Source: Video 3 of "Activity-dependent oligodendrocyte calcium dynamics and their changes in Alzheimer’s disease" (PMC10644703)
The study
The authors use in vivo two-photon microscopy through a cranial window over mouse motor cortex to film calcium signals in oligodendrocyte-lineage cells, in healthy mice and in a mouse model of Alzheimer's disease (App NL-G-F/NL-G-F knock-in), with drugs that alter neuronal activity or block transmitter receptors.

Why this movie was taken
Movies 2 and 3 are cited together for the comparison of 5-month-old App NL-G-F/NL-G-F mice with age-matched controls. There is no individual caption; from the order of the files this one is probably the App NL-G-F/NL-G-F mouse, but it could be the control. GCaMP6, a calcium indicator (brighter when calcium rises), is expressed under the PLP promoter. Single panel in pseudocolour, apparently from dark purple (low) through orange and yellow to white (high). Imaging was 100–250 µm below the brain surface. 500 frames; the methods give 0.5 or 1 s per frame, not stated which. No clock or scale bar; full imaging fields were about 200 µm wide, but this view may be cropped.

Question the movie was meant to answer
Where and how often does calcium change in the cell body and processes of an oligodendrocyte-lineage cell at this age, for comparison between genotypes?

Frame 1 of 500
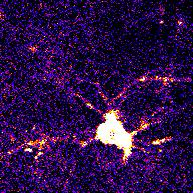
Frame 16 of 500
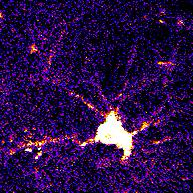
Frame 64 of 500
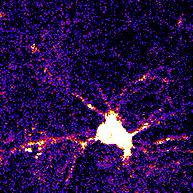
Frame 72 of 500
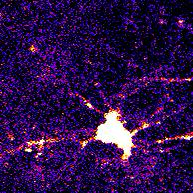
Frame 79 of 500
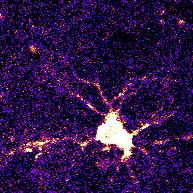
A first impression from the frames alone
The same two distant processes repeatedly become active close together. The horizontal stretch and the lower right process are both bright at frame 1, fading by about 6 and 11, and both rise at 67-72. The horizontal stretch brightens again near 299 and the lower right process follows at about 306-313. The rise near 186 is a partial exception, because the branch raised then is a different, curved one lower down. The notes saw the pairing at 72 but did not connect it with frame 1 or 299-313. Repeated pairing while the process bases stay quiet suggests shared input, for example from one axon or co-active axons, or a signal reaching both branches. A tilt that repeatedly favours this side of the cell is the main alternative.

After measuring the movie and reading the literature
Two branches flash tightly together only once
Two far-apart branches of one myelin-lineage cell light up tightly together in one of the five flashes of the upper branch, and their other overlaps are no more than two such often-active branches would give by chance, so a shared input is not shown.

The tests that would settle cause, a calcium-insensitive channel and axonal calcium, cannot be run on this one-channel movie. The timing test could be run, and came out mixed.

The cell's branches flicker in bouts of roughly 5 to 40 frames. The first reader saw a horizontal stretch of the upper arch and the lower right process light together three times. The flashes are real. The stretch is active at frames 1-9, 65-85, 140-169, 171-201 and 294-306. Registration residuals are at most 0.15 pixel, fixed spots show no consistent brightening, and rises are confined to thin segments, so tilt is unlikely.

One of five stretch events is tightly matched: at 67-72 both outer tips pass half-rise at frame 67 and peak at 71-72. At frame 1 onset is unseen and only the inner zone of the lower process is lit. Near 300 the starts agree but peaks are 12 frames apart. At 186 the lower process has no matching peak, and it peaks alone at about 249, 433, 453 and 473.

The lower process is active somewhere along it in half of all frames. All five stretch events overlap it, but 3.9 would by chance (p = 0.25); for the outer zone two do, against 2.4 expected. Over all 171 pairs of segments, coincidences within one frame are no commoner than chance (5 against 4.0). In favour of pairing, the outer-zone correlation is 0.28 and stays at 0.26 after the shared signal is removed (uncorrected p 0.017-0.037), 13th of 171 pairs. Against it, the inner zone (0.11) and the tips alone (0.25, p = 0.09) are not significant, and the outer-zone correlation vanishes without the first 20 frames and 56-90. Coupling at one of five events would be detected only 18% of the time, so rare coupling is not excluded.

The arch base was not quiet: it was active over 64-110, with six of 19 segments active at frame 72. A weak multi-branch rise is a plausible reading of that episode (inference; the soma is saturated).

In the two other movies, with different cells, spots over 60 pixels apart are clearly correlated only in Video_2; focus was not checked there.

The paper reports counts, areas, amplitudes and durations, with nothing found on synchrony (Figures 1-5). Occasional co-activation of mostly independent process domains is described for cortical precursor cells in PMC10709653. Repeated pairing is therefore not established in this cell; chance overlap is the best account, about 70% likely.

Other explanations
1. Occasional shared input to the two outer zones (one or several axons). For: tight match at 67-72; outer-zone correlation surviving regression (p = 0.017-0.037). Against: 1 tight match of 5; no partner at 186; the lower process peaks alone at 249, 433, 453, 473; inner zone and tips-only tests not significant. No axon channel. About 13%.

2. Weak cell-wide or modulatory rise that reaches several branches. For: six of 19 segments active at 72, proximal arch up. Against: outer-zone correlation survives regression; co-active count p = 0.12; soma saturated. About 13% as the whole account.

3. Tilt or focus change. Against: shifts at most 0.15 px; fixed spots 0.76-1.09 of baseline (one cell-adjacent diffuse blob and edge spots 0.79-1.15) with no consistent rise on the right; right background 1.00-1.04 in the paired windows, 1.14 at 182-198. Not excluded by a second channel. About 3%.

4. Repeated or spliced frames. No anomalously small frame-to-frame differences. Under 1%.

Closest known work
Nearest: PMC10709653 (opened, passages). In vivo cortical OPC process microdomains act independently but are occasionally active alongside several others, and events rise with locomotion. Same: mostly independent process signals with occasional co-activation. Differs: precursor cells, small domains; no repeated pair of distant branches in the passages read.

PMC5052029 (opened, passages): NG2 cells in slices have local dendritic or global calcium responses depending on the input. Same: both signal scales in one lineage cell. Differs: precursor cells, evoked.

PMC10767123 and PMC12148935, opened, passages: oligodendrocyte calcium and sheath growth; nothing on paired branches in the passages read. Battefeld et al. 2019, cited in the source Discussion, not opened.

Left as new: nothing established.

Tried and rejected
The first event detector missed the frame 1 event and most inner-zone events; its overlap counts were discarded and redone. Its correlations (outer zone r = 0.34, p = 0.028; whole process r = 0.27, p = 0.015; inner zone r = 0.11, p = 0.20) agree in direction. In that call the whole-process trace also correlates more strongly with the proximal arch (r = 0.55, p = 0.002, the top pair of 188), so the stretch is not the preferred partner. Data-driven spots give r = 0.23 with the outer process (87th percentile of pairs over 45 px apart) and -0.04 with a spot at the crossing. My earlier statement that the claim failed its own refutation test was too strong: its rank among pairs is high but not distinctive (13 or 27 of 171).

